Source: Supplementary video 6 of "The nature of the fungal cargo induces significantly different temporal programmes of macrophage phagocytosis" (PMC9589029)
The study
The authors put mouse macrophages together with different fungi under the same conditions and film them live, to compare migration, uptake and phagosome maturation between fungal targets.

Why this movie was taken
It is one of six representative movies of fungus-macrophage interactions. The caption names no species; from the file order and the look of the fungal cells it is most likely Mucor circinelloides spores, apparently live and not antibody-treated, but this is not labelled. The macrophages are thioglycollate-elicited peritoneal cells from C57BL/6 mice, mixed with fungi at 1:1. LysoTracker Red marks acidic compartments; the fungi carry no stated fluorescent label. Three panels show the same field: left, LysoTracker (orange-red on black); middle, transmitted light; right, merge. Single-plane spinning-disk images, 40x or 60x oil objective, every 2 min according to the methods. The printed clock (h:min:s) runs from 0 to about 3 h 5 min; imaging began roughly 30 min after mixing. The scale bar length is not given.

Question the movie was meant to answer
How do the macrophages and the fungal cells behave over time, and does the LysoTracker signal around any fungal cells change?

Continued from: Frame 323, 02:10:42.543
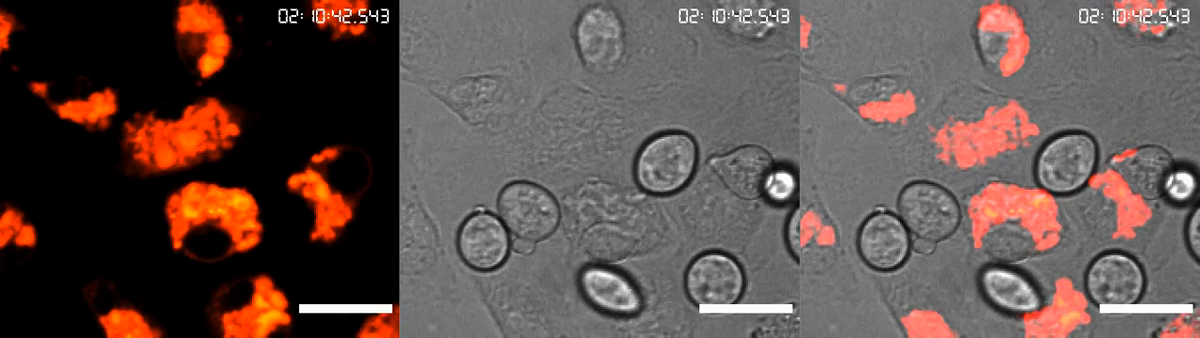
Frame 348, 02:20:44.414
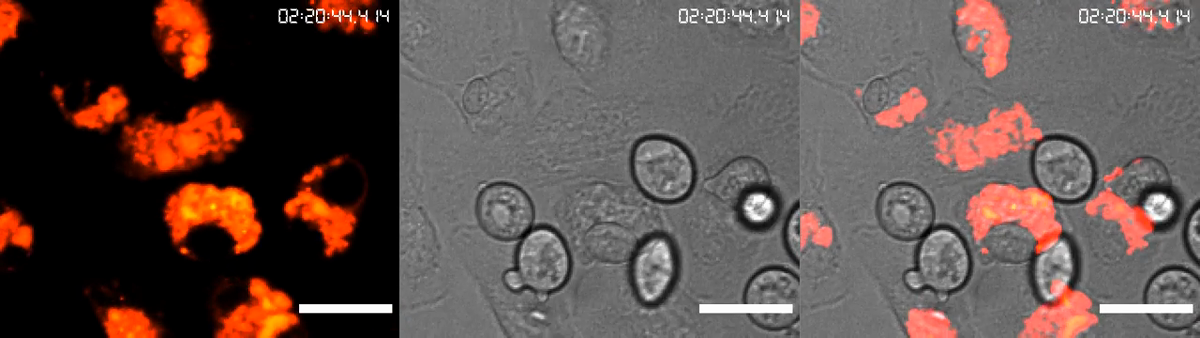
The right-hand macrophage spreads acidic vesicles further along its phagosome: a short LysoTracker-positive group above the granular cell stretches into a chain of puncta by 2 h 18 min to 2 h 20 min. The thin far-side rim is lost at 2 h 12 min to 2 h 14 min and is back by 2 h 18 min to 2 h 20 min, as the chain extends. This fits lysosomes moving through thin host cytoplasm around the cargo, but fusion is unresolved and the rim is not clearly stronger than before. The small spore swings lower, still unringed and close to the granular cell.

The upper-left spore comes back into clear outline with puncta along its far margin. It is no larger than in the first half hour, unlike the free spores. The lower macrophage's oval body, probably its nucleus, loses its nearly closed rim. In the top macrophage, vesicles spread across the dim space, so a phagosome there is unconvincing.

The two-knobbed spore swings below its neighbour and shows both rounded projections moving with it, favouring attached buds over loose particles. The elongated spore pivots against the lower macrophage without clear wrapping. No hyphae emerge.

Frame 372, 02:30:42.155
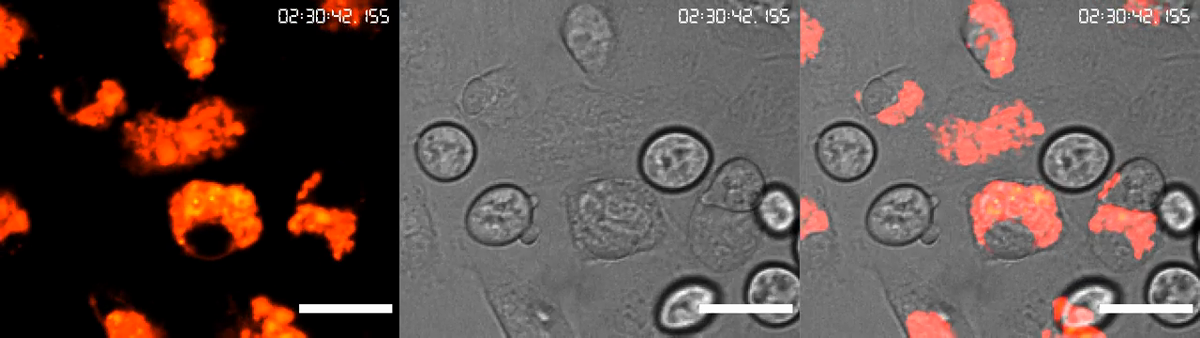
The right-hand macrophage's chain of acidic puncta shortens into a compact rod beside the granular cell. The phagosome's far rim, as clear as at its earlier peaks until 2 h 26 min, disappears at 2 h 28 min and stays out of view. The vesicles probably retracted or clustered, but the rim's loss within a single two-minute step could be focus as easily as a rise in pH.

The border of the lower macrophage's oval body goes the other way, weak at 2 h 22 min to 2 h 24 min and nearly continuous from 2 h 26 min to 2 h 30 min. As this body is more likely the nucleus than a spore, that change does not report phagosome maturation. The bottom macrophage briefly shows a faint ring around its dark space, again without a visible spore inside, then loses it.

The round spore with the tiny knob separates from the two-knobbed one. It is now nearly circular and clearly larger than in the first hour, as expected of swelling that turns an ellipsoid into a sphere. The projection on the other spore turns with it without lengthening. The elongated spore leaves the lower macrophage unengulfed and reaches the bottom one. No hyphae appear.

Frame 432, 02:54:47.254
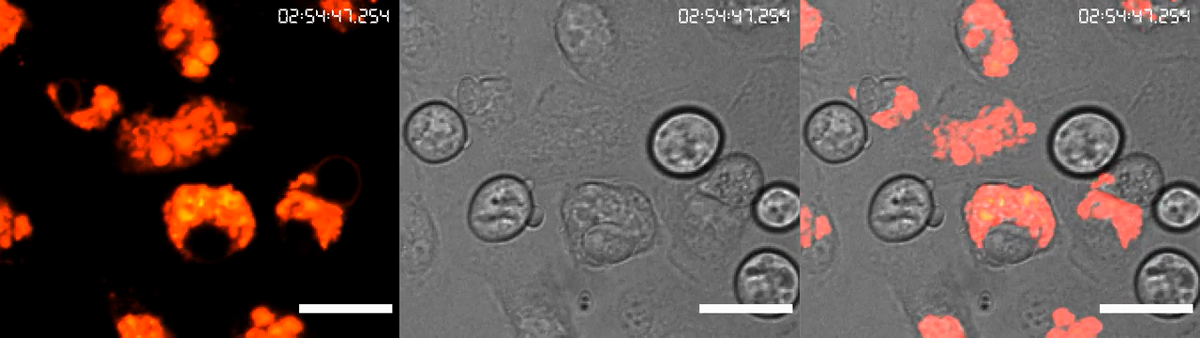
The right-hand macrophage now keeps a LysoTracker border around the granular fungal cell for longer than before. The rim is back by 2 h 34 min, strengthens to about 2 h 50 min and still traces the far side, thin but nearly continuous, at 2 h 54 min. This supports lasting enclosure, but the rim only matches its earlier peaks and does not approach lysosome level. The adjacent rod of acidic vesicles shortens and bends along the phagosome margin, so my "retracted" reading was too simple: the vesicles probably stay close to the phagosome, perhaps docking, though fusion is unresolved. A faint arc also outlines a dark space below the host's main cluster, where no spore is evident, so it is probably the nucleus.

The lower macrophage's oval body, also probably a nucleus, loses most of its rim as its outline sharpens. The upper-left spore shows a faint loop at the end.

The round, unringed spore with the tiny knob drifts up against the upper-left macrophage without visible wrapping; its outline has grown by about a tenth. The small spore rises out of focus, then settles again beside the granular cell. No knob lengthens, and no hyphae appear.

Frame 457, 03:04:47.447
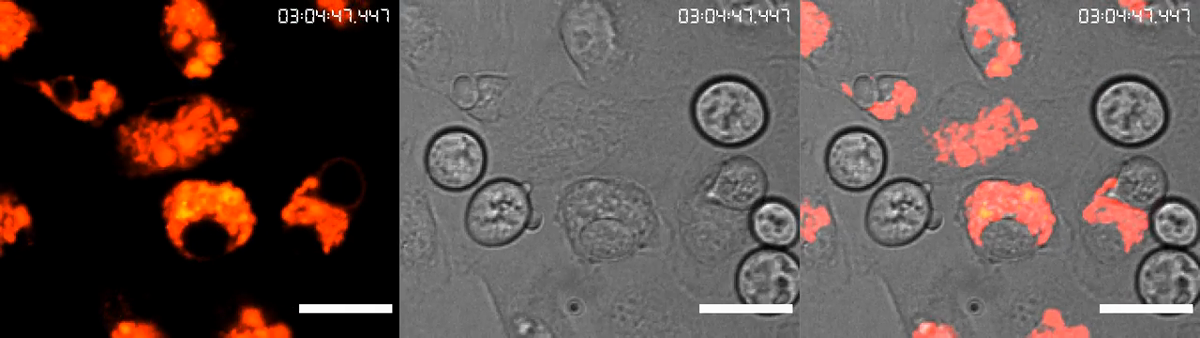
The upper-left macrophage now keeps the steadiest LysoTracker border of the movie around its spore: a thin loop is present in every frame of these ten minutes, and a punctum sits on it at the end. The acidic vesicles at the spore's far end stretch into a tapering tail, probably entering a thin cell process. The spore is therefore most likely enclosed. Its rim stays far dimmer than the lysosomes, but a close-fitting phagosome holds little acidic fluid, so this does not exclude maturation.

The granular cell's rim vanishes at 2 h 58 min to 3 h and returns by 3 h 4 min, so it is visible only intermittently. The lower macrophage's oval body shows just a trace of rim and, lying flat inside the cell with no thick wall, looks like a nucleus.

The round spore leaves the upper-left macrophage unengulfed and joins the two-knobbed one, while the large spore separates from the granular cell. The round spore is now almost a sphere, with about twice the outlined area it had at 10 minutes, whereas the granular cell's body is only about a tenth larger than at the start. After three hours no free spore has been taken up in view, and none has formed a hypha.

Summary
Macrophages bind fungal cells, enclose them in membrane and normally acidify the phagosome by proton pumping and lysosome fusion. Here two fungal cells are apparently already enclosed at 0 min: the granular cell in the right-hand macrophage and the small spore at the upper left, each with a thin LysoTracker rim. No further uptake is seen. Their rims fade and return, often within one two-minute step, without a lasting rise by 3 h 4 min; focus probably explains much of this. The lower macrophage's ringed oval body is more likely its nucleus, since it lacks a thick wall and does not enlarge. The macrophages barely migrate, and unringed spores touch them and leave unwrapped.

The free spores swell throughout. The large one roughly doubles its outlined area between 16 min and 2 h 32 min, and the tiny-knobbed one between 10 min and 3 h 4 min, rounding from oval to almost spherical. This is the swelling that precedes germ tubes in *Mucor* (PMC10849972); no hypha emerges.

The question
The movie answers it partly. The macrophages stay nearly in place, retain two fungal cells and leave the others unwrapped, while the free spores move about and swell. LysoTracker around the two retained cells fluctuates without a steady trend: compare 0 min (both ringed), 38 min (both almost unringed), 2 h 26 min (granular cell ringed) and 3 h 4 min (both ringed). A rim far dimmer than lysosomes is not proof of failed maturation, because this paper's movies with other fungi show similarly thin, dim rings around yeasts. Nor is a thin rim proof of a phagosome, because dark spaces without spores are also outlined. One plane, saturated lysosomes, focus shifts, unconfirmed species and few cells prevent conclusions about sealing, pH or fusion.

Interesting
1. Free spores double in outline while the granular cell's rounded body grows only about a tenth and the upper-left spore shows no growth to at least 2 h 18 min. Macrophages may arrest swelling: peritoneal macrophages in another study completely inhibited swelling of early internalized *M. circinelloides* spores (PMC10849972). The two cells could instead be less active. Confidence is high for free swelling and moderate for the contrast, with only two enclosed cells. Volumes tracked in three dimensions, before and after uptake, would test it.

2. Lysosomes flank the enclosed cells, yet the rims stay thin and intermittent. Fusion could be limited; *Mucor* is reported to block phagosome maturation (PMC7344864). A tight phagosome moving through the focal plane could look the same. Confidence in any mechanism is low. Ratiometric pH probes on spores, LAMP1 imaging, z-stacks and killed-spore controls would separate these.

3. A large free spore carries two blunt projections that move with it but do not lengthen (1 h 46 min to 3 h 4 min), and another spore has a similar pair at 0 min. They could be yeast-like buds, stalled germ tubes or firmly attached particles. Confidence is low; chitin and nuclear staining with longer imaging would help.

